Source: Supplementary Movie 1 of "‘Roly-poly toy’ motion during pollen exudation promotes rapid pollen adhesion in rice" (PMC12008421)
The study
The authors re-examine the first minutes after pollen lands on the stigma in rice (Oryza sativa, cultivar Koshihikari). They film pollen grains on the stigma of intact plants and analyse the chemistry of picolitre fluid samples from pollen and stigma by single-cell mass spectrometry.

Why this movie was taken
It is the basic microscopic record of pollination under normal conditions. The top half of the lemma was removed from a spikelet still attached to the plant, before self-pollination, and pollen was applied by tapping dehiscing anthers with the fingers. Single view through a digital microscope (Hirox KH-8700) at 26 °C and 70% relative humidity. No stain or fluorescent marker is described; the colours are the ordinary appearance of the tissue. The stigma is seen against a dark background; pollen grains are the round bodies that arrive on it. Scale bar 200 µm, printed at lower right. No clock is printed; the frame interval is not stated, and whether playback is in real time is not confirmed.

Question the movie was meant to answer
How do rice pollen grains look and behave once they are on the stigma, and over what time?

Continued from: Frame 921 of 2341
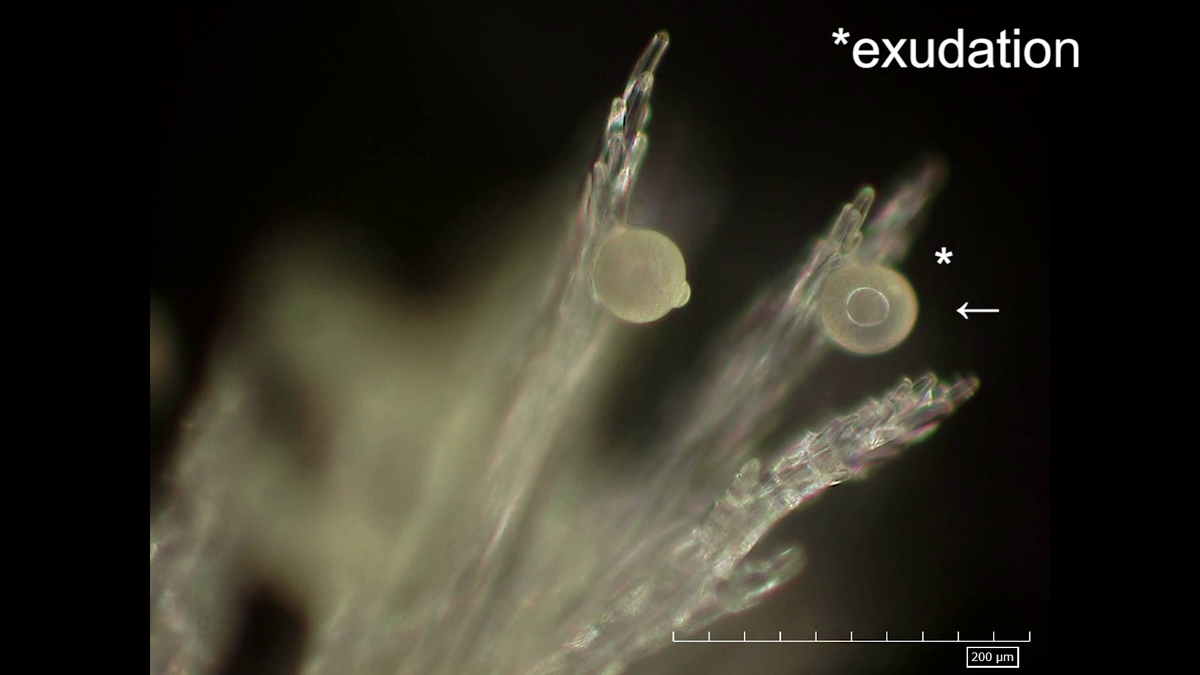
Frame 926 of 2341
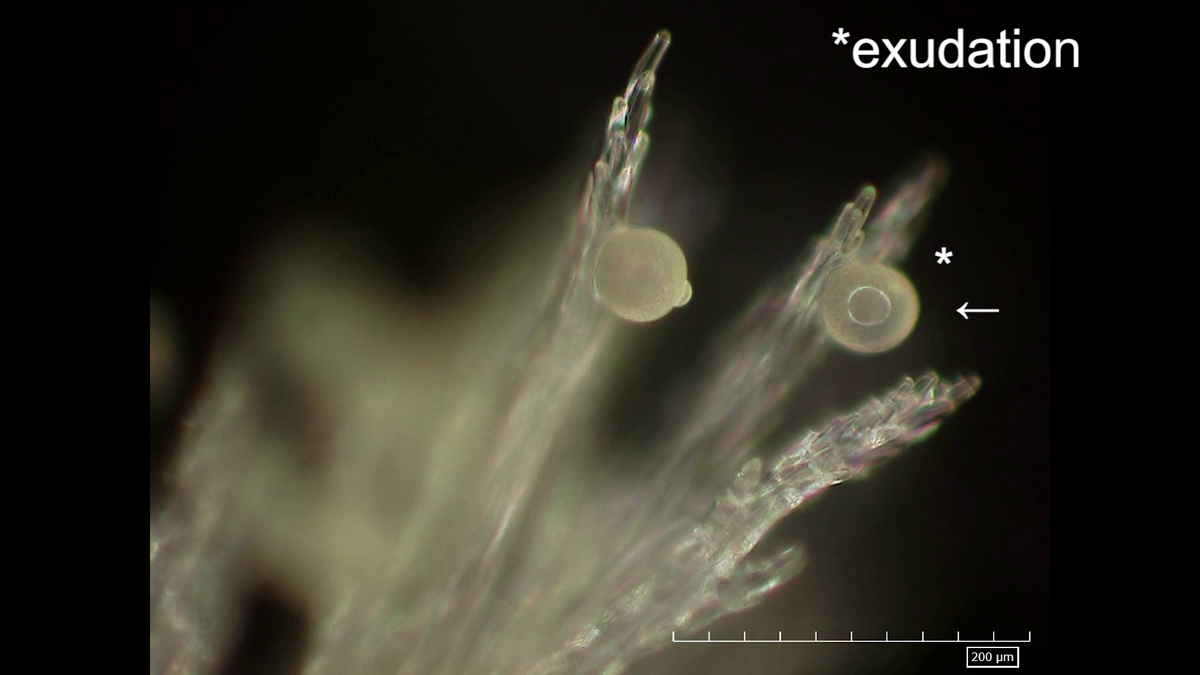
Neither captured grain visibly advances its response over these few frames. Both hold their width, and the roughly 1 µm shift is shared with the branches, so it is drift rather than another roll. The grain on the front of its branch has therefore stayed settled after its abrupt move, consistent with a new, stable contact.

The dome on the other grain keeps its size, smooth edge and position, without spreading over the surface or dripping. A small droplet pinned by surface tension would behave this way, but so would a bulging pore wall or an early tube tip. This brief steadiness cannot separate them; spreading, reabsorption or elongation would.

The front grain has a faint pale patch just inside its outer margin, close to the authors' exudation asterisk. It persists and might be the earlier bump turned partly toward us, but a reflection is also possible. The clearer rim of this grain persists without an obvious further gain in transparency.

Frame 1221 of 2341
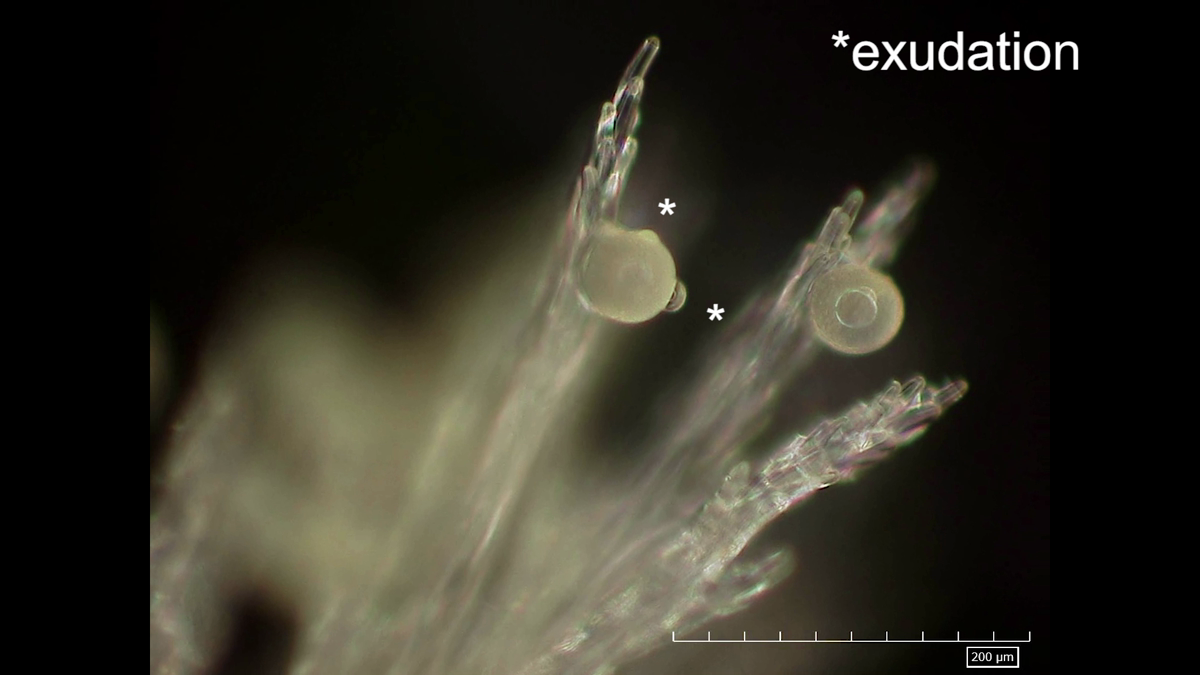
The grain on the side of its branch is probably still exuding fluid, now at two separate sites. Its existing dome grows outward from about 5 to 8 µm and turns from pale to clear with a dark rim, like a small refractive droplet rather than dense, starch-filled cytoplasm. This makes a bulging wall or tube tip less likely, without ruling them out. Later, a second, lower bump rises near the papillae, about a quarter of the way around the grain, to nearly 2 µm. Both cannot come straight from a single pore, so fluid may also cross the wall, spread over the surface and bead up, or creep from the papillae.

Both grains meanwhile narrow by about 3%, each losing roughly 9% of its volume, several picolitres. As a cap about 15 µm wide, the dome holds only about 1 pL, so most of the lost water must go elsewhere, probably into the air or the stigma.

The front grain stays put while its pale patch brightens and broadens, and a second arc appears beside its ring late on, as a raised bead catching the lamp would give. Neither grain shows an elongating tube.

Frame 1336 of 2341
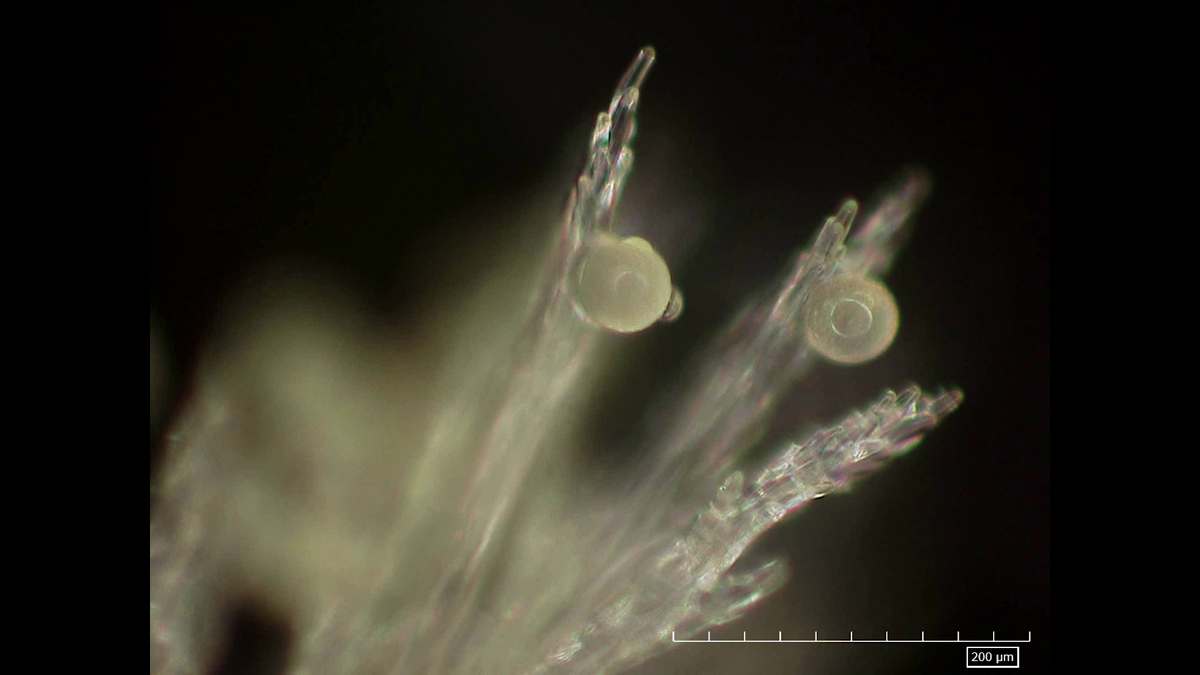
The grain on the side of its branch is nearing a plateau: the clear, dark-rimmed dome holds at about 8 µm, the bump near the papillae rises only slightly, to about 2 µm, and neither spreads or merges. Shrinkage slows too, with each grain narrowing by less than 1%, to about 53 µm.

That persistence is informative. At 70% humidity, a picolitre droplet of pure water should dry within about a second. If these are droplets, they are probably rich in solutes, coated by a film that slows drying, or refilled as fast as they evaporate. A structure enclosed by wall or membrane would also persist, so an early tube tip is not excluded.

The front grain does not roll. Fine arcs come and go beside its ring as focus and lighting vary, but always where the pale patch lies, which supports an uneven, beaded surface there. A faint ring returns on the other grain, favouring a lamp reflection. No tube elongates, and the papillae look intact.

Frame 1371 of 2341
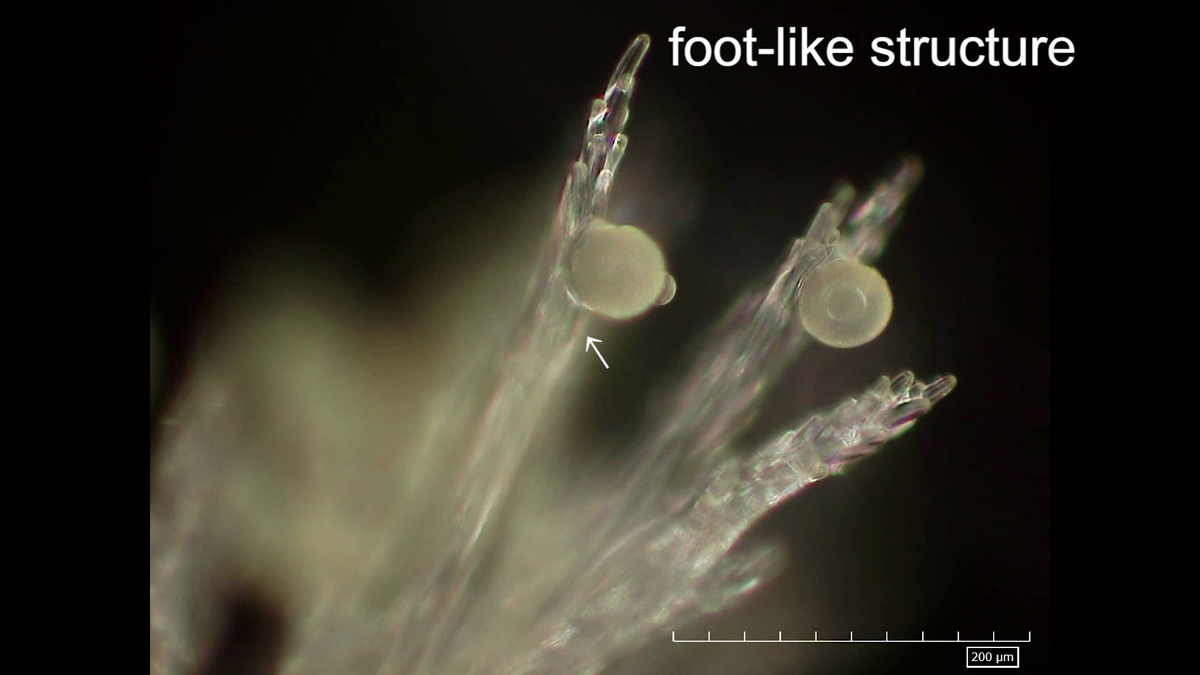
The captured grain on the side of its branch is enlarging its wetted contact with the stigma: the small bump near the papillae sinks by more than 1 µm over about 30 frames and leans into the corner beside them. The papillae stay sharp once focus settles early on, so focus does not explain it. Capillary forces are probably drawing this fluid into the upper contact, much as the lower bump was lost at the lower one.

At that lower contact, a thin, pale edge bridges the corner between grain and shaft, just where the authors' arrow marks a "foot-like structure". It has been there since the lower bump vanished, so the label marks its presence and not its formation. In Brassicaceae, a similar foot forms when pollen coat flows onto the papilla and mixes with its surface layer. Here it is probably a meniscus of grain coat and exudate, perhaps with fluid from the papillae, giving water and signals a continuous path. A deformed papilla or hidden early tube could look similar.

Grains and branches shift together by about 8 µm, so the attachment holds. The dome persists, its slightly lower look coming with changing focus. Neither grain sends out an elongating tube.

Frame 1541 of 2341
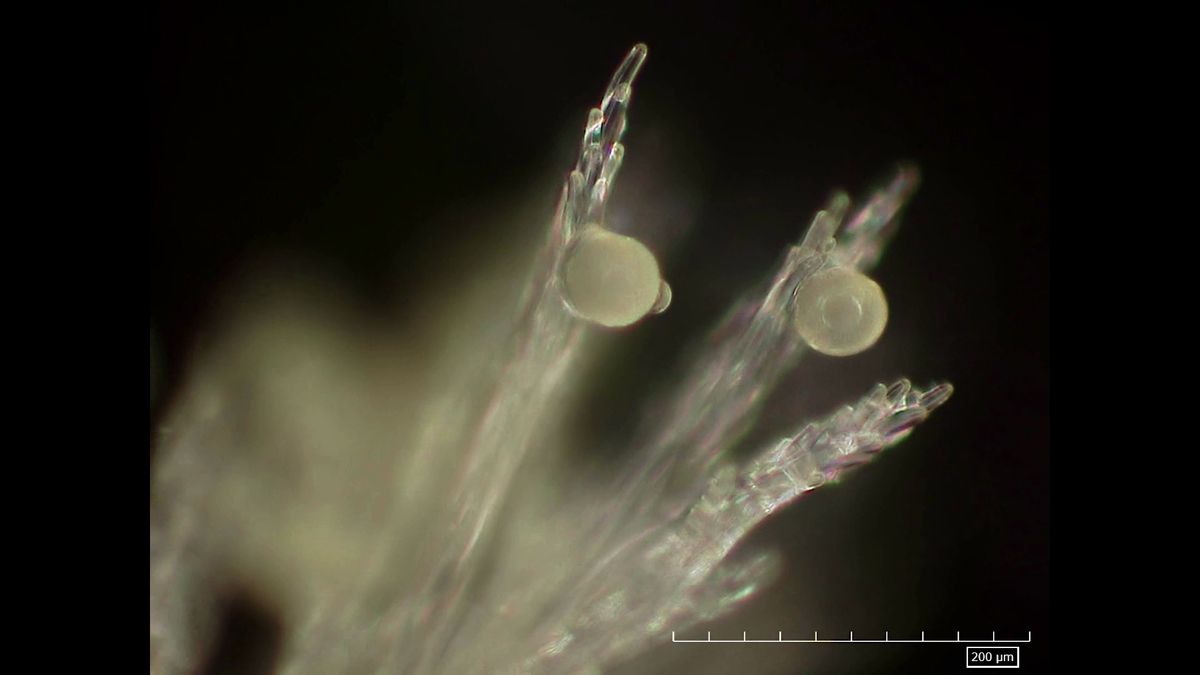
The grain on the side of its branch stays in its plateau, holding its foothold and its dome without visible progress toward a tube. At the start, the last of the bump near the papillae disappears into a straight shoulder beside them, while the papillae remain sharp, so its fluid has probably joined the upper contact. The pale edge bridging grain and shaft below remains after the authors' label goes, neither widening nor creeping along the branch. If it is a meniscus, it has probably reached a balance of surface forces and could still carry water and solutes. The dome keeps its 7 µm projection, rounded shape and site, and the longer it fails to elongate, the less it resembles a tube tip, although a delayed tube or a bulging wall remains possible.

Both grains are now about 52 µm wide, and their earlier narrowing has nearly stopped. They move only with the branches, by roughly 5 µm. A 1 µm change in diameter would alter volume by about 6%, so slower exchange, or uptake balanced by exudation, would go unnoticed. The front grain shows only a low swelling on its outer rim, near the pale patch.

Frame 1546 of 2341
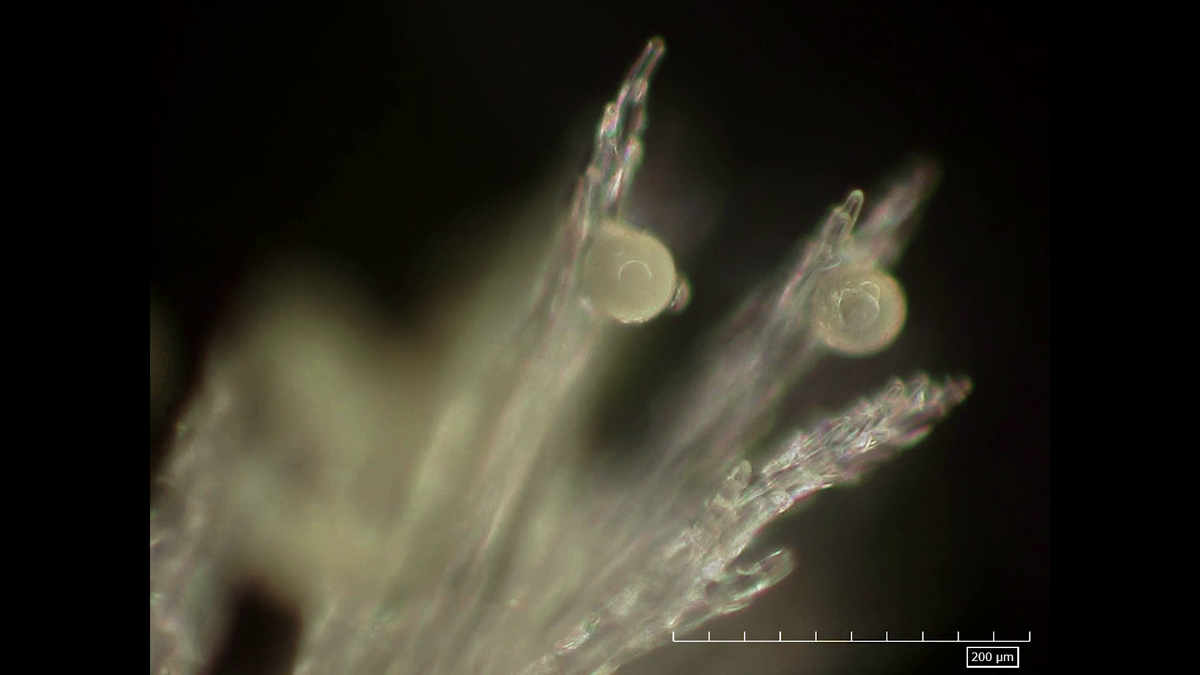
The front grain probably carries a raised bead on the side facing us, so exudation is not limited to its neighbour. With focus now nearer its exposed face, a rounded outline about 10 µm wide appears beside the broad ring, where the earlier rim bump turned into a pale patch and where the second arc flickered. Smaller arcs beside it suggest that this face is uneven elsewhere too. A droplet fits best, but a reflection, or the pore with its plug or an emerging tube tip seen end-on, is possible.

The bead's outline is revealed abruptly as focus shifts, perhaps across an edit, so this is not fresh outflow. The neighbour's dome keeps its site and roughly its projection; bright specks along it may be surface texture or reflections. Both grains move about 10 µm with their branches, remain attached and keep their width, with no elongating tube.

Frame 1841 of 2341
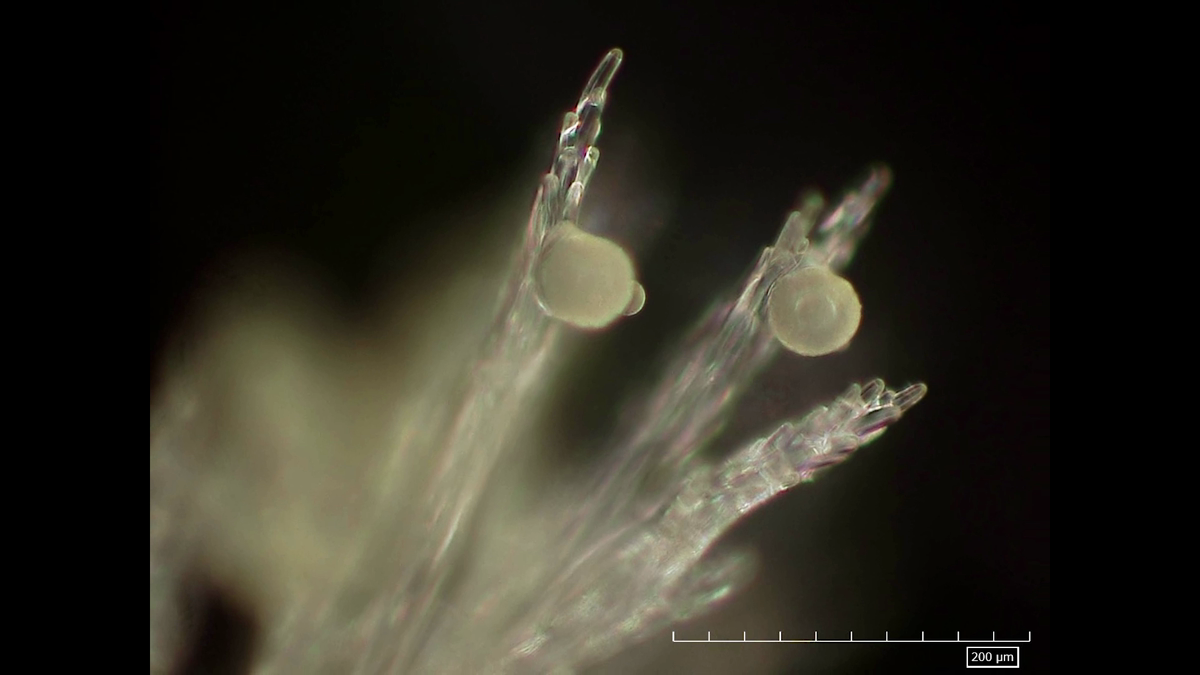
Both grains probably now carry exudate at several points on their surfaces, and its spread is slow. Once focus has returned to the rims, the front grain's outline, smooth before, gradually becomes uneven, with low irregularities a fraction of a micrometre high, close to some of the authors' asterisks; the side grain's lower edge roughens slightly as well. With only one pore, several sites favour fluid crossing or spreading over the wall and beading up, although wrinkling of the wall after the earlier volume loss, or an uneven coat, could look similar.

The side grain's dome is smooth and translucent, about 20 µm across at its base and still projecting only 6–7 µm, so the earlier specks were not a lasting texture. A blunt shoulder persists beside the papillae, with no separate bump, as expected if that droplet merged with the contact. The front grain's facing bead is lost from focus.

Both grains drift about 25 µm with their branches without detaching and keep a width of about 52 µm. Neither extends a tube, so visible exudation precedes any visible germination here.

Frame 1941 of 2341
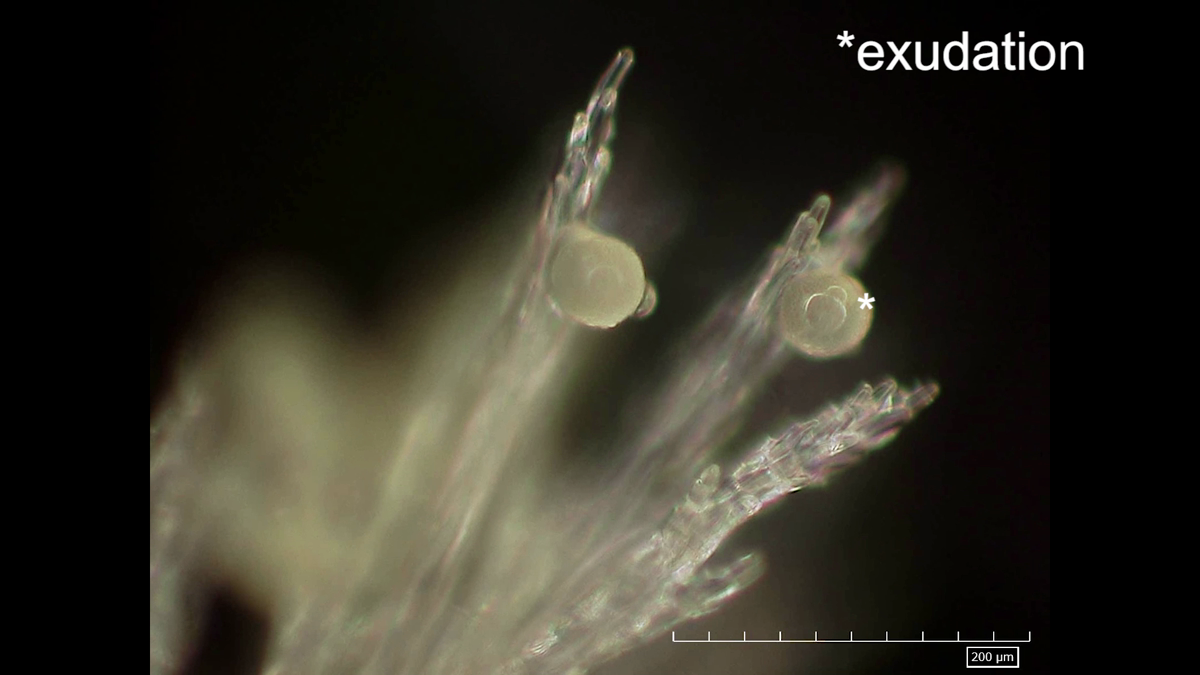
The front grain is probably holding a bead of exudate on its exposed face. As focus climbs smoothly from the grain's rim to that face, a rounded outline about 11 µm wide sharpens where I noted one before, now beside the authors' exudation asterisk. Its return shows that the bead had only been hidden, and its sharpening should not be read as fresh outflow.

The broad ring returns with the bead, and a fainter central ring appears on the side grain without a bead beside it. This favours reflection for the rings and a feature particular to the front grain for the bead. The pore with its rim, or a tube tip seen end-on, could still look similar.

The side grain's dome keeps its site and projects about 7 µm, so it has neither dried up nor elongated. Its shoulder and the front grain's rim irregularities soften as focus leaves them. Both grains stay attached, drift about 7 µm with the stigma and extend no visible tube.

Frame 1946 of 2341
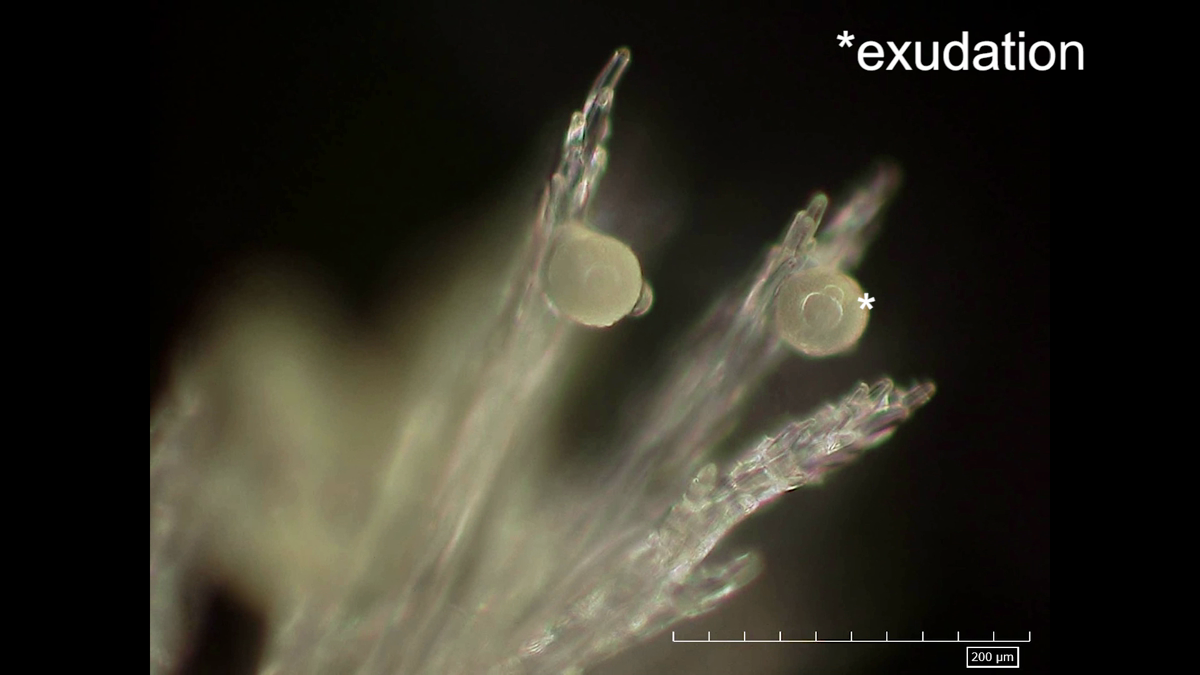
Neither grain visibly advances its response over these few frames, so exudation, if that is what the bumps are, remains at its plateau. The side grain's dome keeps its site, clear interior and projection of about 7 µm, and the front grain's bead stays about 11 µm wide beside its ring. Both grains move only about 2 µm, together with their branches, so neither rolls and the attachments hold.

The bead's outline meets the broad ring where the ring's arc is interrupted. A droplet raised on the surface would disturb a lamp reflection in this way, which modestly supports that reading, but a pore or tube tip seen end-on could do the same.

Neither grain clearly changes width or extends a tube. Such a brief steady spell argues against rapid outflow or drying, but slow water exchange through the hidden contacts could continue unseen.

